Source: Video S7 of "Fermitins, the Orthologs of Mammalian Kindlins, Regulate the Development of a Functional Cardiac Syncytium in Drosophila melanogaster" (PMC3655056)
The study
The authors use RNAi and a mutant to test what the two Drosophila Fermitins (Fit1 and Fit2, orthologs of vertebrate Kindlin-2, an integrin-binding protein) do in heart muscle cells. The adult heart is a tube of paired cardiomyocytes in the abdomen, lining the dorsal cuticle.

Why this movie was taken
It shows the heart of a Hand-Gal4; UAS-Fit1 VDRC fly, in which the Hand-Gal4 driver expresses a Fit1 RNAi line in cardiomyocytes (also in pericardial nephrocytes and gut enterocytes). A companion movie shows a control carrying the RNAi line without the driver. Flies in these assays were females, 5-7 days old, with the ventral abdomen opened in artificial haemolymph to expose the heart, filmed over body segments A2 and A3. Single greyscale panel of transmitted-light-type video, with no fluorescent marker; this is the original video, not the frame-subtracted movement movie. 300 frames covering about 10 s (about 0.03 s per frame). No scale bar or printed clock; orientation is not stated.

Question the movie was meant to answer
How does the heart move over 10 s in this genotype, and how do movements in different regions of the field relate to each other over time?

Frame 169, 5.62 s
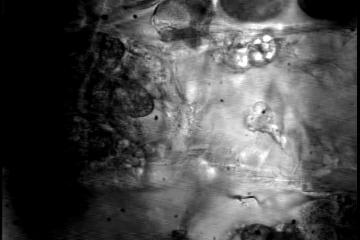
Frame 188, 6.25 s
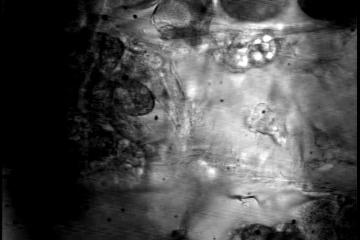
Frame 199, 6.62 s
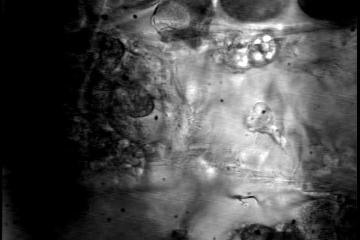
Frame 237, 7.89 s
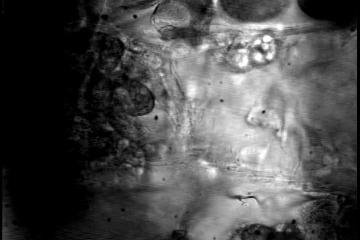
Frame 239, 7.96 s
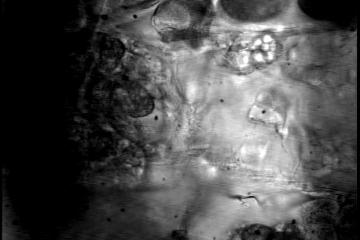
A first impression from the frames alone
Tail-side tissue precedes three consecutive band beats by a similar, long delay. Onset times in the notes hide a repeated order. Tail-side contractions near 5.15, 6.19 and 7.42 s are followed by full band beats near 5.59, 6.59 and 7.93 s, with lags of about 0.44, 0.40 and 0.51 s. Both regions also have a shorter interval followed by a longer one (tail-side about 1.0 then 1.2 s, band about 1.0 then 1.3 s). The order is absent before 5 s, and after 9.06 s the next band onset is about 0.9 s later. It qualifies the earlier conclusion that no order repeats. A lag this long is hard to explain by ordinary cardiac conduction. My guesses are a temporary 1:1 phase relation through a weak electrical or mechanical link, a shared slow drive, or chance between two rhythms of similar rate. Three pairs cannot decide.

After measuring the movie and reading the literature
Two separated heart patches align briefly, perhaps by chance
In one fly heart whose muscle cells have come apart, one patch twitched about half a second before another for 3 of its 6 twitches, and ten seconds of film is too short to tell a passing link from the chance drift of two separate rhythms.

When both Fermitins are silenced, the fly's heart cells part (Fig 2) and no longer beat as one. This movie shows it: band, tail-side tissue, upper-right tissue with the teardrop, the band's top edge and a small nearly regular unit each have their own event train. In the control S5 the two regions measured beat within about 0.2 frame.

The test that would settle the finding cannot be run: there are six tail-side events and no longer recording, stimulation or cut.

The reader's numbers are right. Tail-side onsets at frames 154.8, 186.3 and 222.9 precede full band beats by 0.44, 0.39 and 0.53 s, and the same events are in the authors' movement movie S8. But that is 3 of 6 events. All six lags are 49, 43, 13, 12, 16 and 26 frames. Near frames 87 and 270 the band is slightly ahead, and the band beat at 130.4 has no tail-side event in the 42 frames before it. Over the record neither lag spread (P 0.77) nor phase (P 0.80) differs from chance, while a fixed lag throughout would have been detected. A lasting lead is therefore not supported.

A brief link is harder to exclude. The triple occurs by chance in 3-10% of surrogates in the stated direction, and 6-11% in either. It was chosen after looking: across six trains in this field a third of surrogate sets contain such a run, and another pair here gave a tighter one. Yet an injected loose three-beat lock would look much the same. The patches' similar mean intervals, 47 and 43 frames, make a passing alignment easy.

Other movies do not repeat the long delay (0 of 2). Against independence, S3 has left-edge tissue preceding four consecutive centre beats by 0.05-0.17 s (P 0.02-0.03, after removing shared motion); its delay is different, and pull by neighbouring tissue may remain. S15 shows no excess (P 0.66). I first reported no runs in either and correct that here.

I favour chance alignment of largely independent rhythms (about 78%), with weak coupling about 15%. The paper reports the asynchrony through a zero-lag R2 (Fig 4), which is blind to delays. Its figures and text that I read give no lags. Intermittent entrainment of heart cells is known in theory, and mechanical synchrony in culture. That the patches are separate cardiomyocytes is inferred; no marker shows it.

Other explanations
1) Brief or weak 1:1 coupling, electrical or mechanical, about 15%. For: three similar lags, similar rates, uncorrected P as low as 0.03, and a short-lag run in S3. Against: 3 of 6 events only, reversals, no phase concentration; S3's delay (2-5 frames) is not S7's (12-16), and S3's edge region is partly moved by its neighbour (raw correlation 0.43 before cleaning); S15 shows none. Band intervals without a tail-side event (29.8 frames), with an early one (29.6) and with a late one (30.0) are alike, three intervals only.
2) Shared slow drive, about 5%. For: a small upper-right unit is nearly regular (mean 24.0 frames, CV 0.09; two of its times were set by hand where other motion overlaps). Against: neither tail-side (P 0.71) nor band (P 0.89) keeps phase with it. A drive outside the field is untested.
3) Ordinary slow conduction, about 1%. Against: tail-side events at 37.7 and 87.8 have no full band beat for over 42 frames, and a band beat occurs without one; 0.4-0.5 s is about a whole heart cycle at the paper's roughly 2 Hz.
4) Imaging artefact, about 1%. Against: no repeated frames, flat baselines and confined events.

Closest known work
Nearest: PMC3655056 (source, opened): same movie, asynchronous regions, no lag analysis. What is left as new is only the order of 3 of 6 events, which is unproven.
PMC4482443 (passages opened): Talin loss in the fly heart leaves gaps, and first-instar loss made the heart appear to fibrillate from asynchronous contraction of myocytes; no pairwise lags.
PMC8313529 (passages opened): two human cardiac spheroids without direct contact beat independently, then synchronously under compression; different system.
PMC5797104 (passages opened): theory of mechanically driven cardiomyocytes with spontaneous, entrained and intermittent 'bursting' states; the form a real brief lock might take, with minutes needed to entrain.
PMC4032615 (abstract listing only): ilk and integrin in fly cardiac ageing and arrhythmia.

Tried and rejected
Shared pacing by the small regular unit: not supported for tail-side or band. Top edge of the band as trigger of tail-side events: 5 of 8 top-edge events lead one by 2-12 frames, but the other 3 by 30-42; not pursued. First positive control used unsuitable beats and returned 'inf'; rebuilt in a check. A check's 'no run of three' in S3 and S15 was withdrawn: neighbours' motion added false events to S3's edge trace, and in S15 92% of surrogates gave a run of 3 or more while 2 was observed, so that result carried little weight; a check replaces it. S3's cleaning was done two ways, one by hand, and both are reported. A check's S5 lags alternate between zero and one cycle because the beats are simultaneous; onset lists were used instead.

